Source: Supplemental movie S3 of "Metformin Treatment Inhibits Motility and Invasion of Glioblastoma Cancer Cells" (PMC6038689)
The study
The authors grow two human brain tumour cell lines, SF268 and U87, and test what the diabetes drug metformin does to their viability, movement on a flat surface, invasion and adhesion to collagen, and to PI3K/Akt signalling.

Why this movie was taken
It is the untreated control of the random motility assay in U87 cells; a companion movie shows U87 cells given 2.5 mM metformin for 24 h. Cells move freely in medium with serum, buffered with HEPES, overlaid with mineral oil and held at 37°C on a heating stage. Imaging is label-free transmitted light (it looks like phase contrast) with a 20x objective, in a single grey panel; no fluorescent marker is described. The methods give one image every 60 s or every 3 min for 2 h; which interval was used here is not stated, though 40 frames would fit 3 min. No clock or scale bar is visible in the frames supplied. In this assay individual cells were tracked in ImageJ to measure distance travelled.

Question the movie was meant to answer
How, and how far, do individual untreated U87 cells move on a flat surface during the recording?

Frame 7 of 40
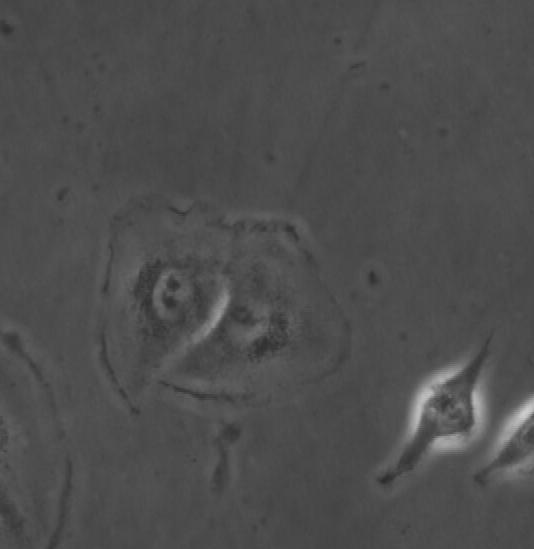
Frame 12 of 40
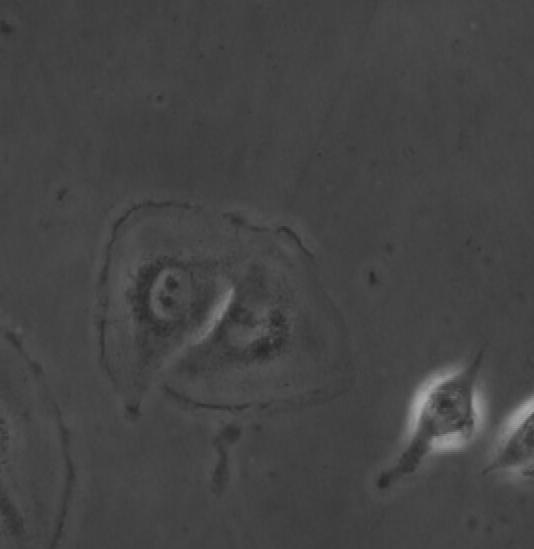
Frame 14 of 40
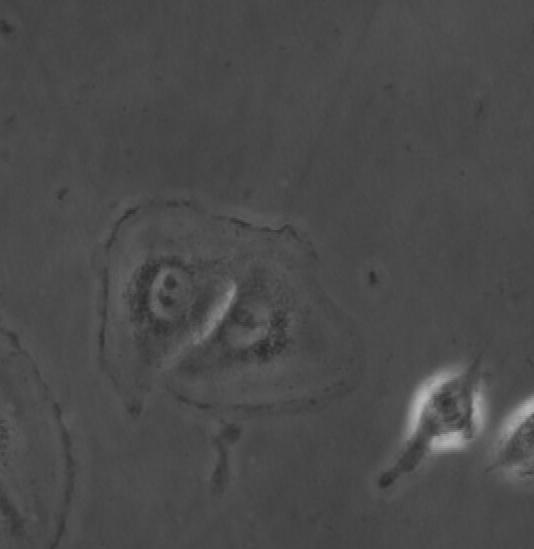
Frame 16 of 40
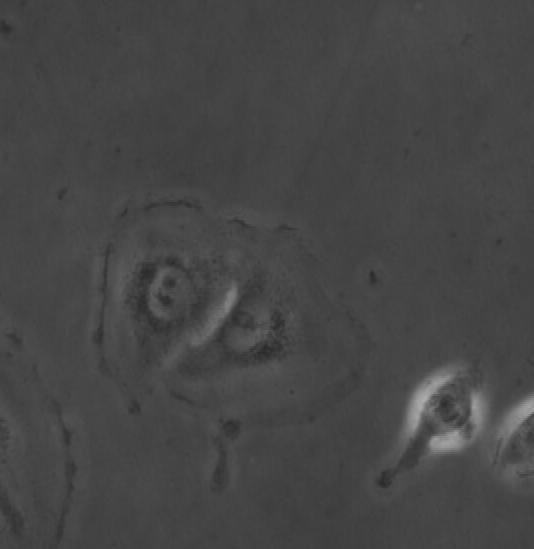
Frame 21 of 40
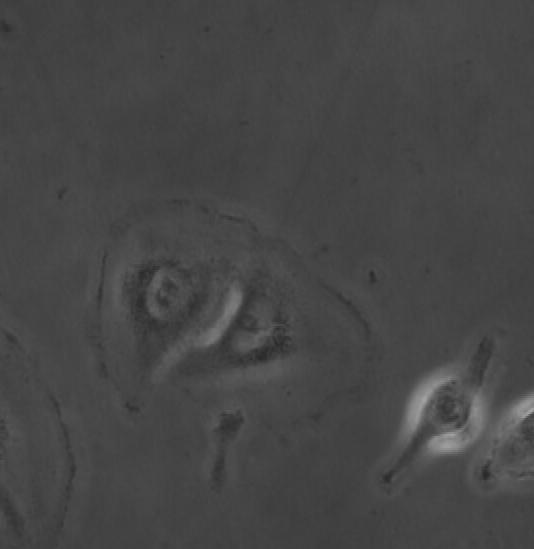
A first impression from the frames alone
Lost processes regrow along the same line to almost the same end points. Seen: the process facing away from the spread pair shrinks to a stub by about frames 16-18, then regrows from frame 19 along its former axis to nearly its former reach. The process facing the pair releases at about frames 23-26, then regrows from about frame 28 and by frames 37-40 ends close to where its first tip sat in frames 12-16. The regrown processes are blunter and more granular than the originals. Known: retracting cells can leave retraction fibres, adhesion remnants or deposited matrix. Inference: the cell may be reusing an adhesive footprint, so its past position biases its next protrusion and keeps it oscillating on the spot. A fixed internal axis (microtubules, nucleus) would give the same line, but would explain the shared end points less directly. Only one cell, with one regrowth at each end.

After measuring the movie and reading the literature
Brain tumour cell regrows lost arms in place
In one movie a spindle-shaped brain tumour cell pulled in each of its two arms and pushed each out again to nearly the same spot, but the movie shows no leftover fibre guiding it and cannot separate a sticky footprint from the cell's own fixed axis.

The cause is untested: this movie has no marker for adhesions, and the one test it allows, for a leftover fibre, was negative. What is seen is simpler. In the untreated U87 movie, 2 of 2 arms of the one complete spindle cell are lost and rebuilt near their old ends.

The upper arm starts as a thin spike, shrinks to a stub by frames 16-18, and grows back from frame 17 as a broad, grainy arm. Its tip reaches the old place at frame 22 and holds for 18 frames with 1.1 px scatter. Old and new ends are 3 px apart after an excursion of about 50 px. The lower arm thins from frame 21, just as the upper one arrives, and slides in as a bead. It regrows from about frame 30 and ends about 6 px from its old foot, 82-88 px out against 88-90 before. The movie ends there, so a lasting stop is shown for the upper arm only. The foot of a neighbour at the frame edge fades from 67 to 2.6 units of dark signal and comes back to 31-39 in the same small box. Drift is small; focus worsens, which weakens only the remark on late texture.

Two readings remain. A sticky remnant could guide the arm. In favour, the upper arm did not lengthen after the other end let go (inference). Against, the vacated strips score no darker than empty background, while a known thin trail is found in the same frames. Fibres of 100 nm or deposits would escape. Alternatively the cell keeps an internal axis and a usual length: the body barely moves, and at the upper stub stage its halo points along 63-65 degrees, the arm's own line, though it is only slightly elongated. The lower arm gave no such match, but a touching neighbour spoils that measure.

Other movies gave 0 of 5 clear repeats. In S4 a metformin-treated U87 tip overshoots its old edge by about 11 px. In S2 an SF268 cell loses an arm, does not rebuild it, and makes another at a new angle. In S6 a cell seems to touch its abandoned fibre again, though the link may have been out of focus.

The source paper plots only distances. Oscillating bipolar U87 cells, footprint memory and respreading along fibres after mitosis are known. This is a small, real example of a known kind. Next: measure end points in many spindle cells against body axis, with interference reflection of the vacated strip.

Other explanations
1. Internal axis plus usual arm length, about 50% as the main cause. For: body still, same angle, halo axis 63-65 deg at the upper stub stage, no fibre. Against: equal length is an extra assumption; halo axis at frames 27-31 is 109-113 deg, not the lower arm's 42 deg (mod 180), but the touching neighbour contaminates that mask.
2. Adhesive or matrix footprint, or sub-resolution fibre, about 35%. For: upper stop, neighbour's foot. Against: no fibre seen; S4 overshoot; S2 not re-used.
3. Tension seesaw: upper arrives at frame 22 as the lower releases (21-24). About 50% as a contributor to timing only; one event.
4. Defocus hiding an arm that never left, under 5%: the lower tip is followed inward continuously.
5. Chance with few free directions: untested, n = 2 tracked arms of one cell plus one foot.

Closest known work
PMC3972233 (opened, passages): U87 cells made bipolar on fibronectin stripes show oscillatory whole-cell movement, driven by actomyosin, with protrusion-retraction cycles at both ends. Nearest in cell and behaviour; there the stripe imposes the axis, and the passages read do not measure return to an end point.
PMC8257581 (opened, passages): MDCK cells deposit fibronectin and laminin footprints and turn back at the edge of visited ground. Nearest for the proposed cause; whole-cell migration over hours, overshooting the edge step by step.
PMC7614879 (opened, passages): retraction fibres keep a memory of shape and daughters respread into the mother's footprint; mitosis, not interphase.
PMC10431708 (opened, passages): fibroblast tracks guide other cancer cells. PMC7617726 (opened, passages): retraction fibres are about 100 nm thick.
PMC10724141, PMC8942371: abstracts in search only, Rho/Rac protrusion-retraction cycles.
Left as new: only that 2 of 2 arms of one unpatterned interphase U87 cell returned within about 3-6 px.

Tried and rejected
Fixed-line tracker failed at upper frames 14-16 and lower 28-31; gridded panels used instead. First fibre test used wrong trail coordinates, so that control is void; repeated with local search and matched null. Phase-correlation shifts in the right-hand debris box reach over 20 px because a spreading cell enters it; not used. Fibre scores taken while the process itself lay in the strip (upper 10-12 and 26-30, lower 10-18) carry no meaning. S4 tracker jumped to debris in frames 15-17, 19-21, 28-29 and 36. Neighbour tip tracker in a check was noisy, replaced by the box measure in a check. Strip tracker of a check is unreliable in frames 23-29. No test against chance: too few arms.

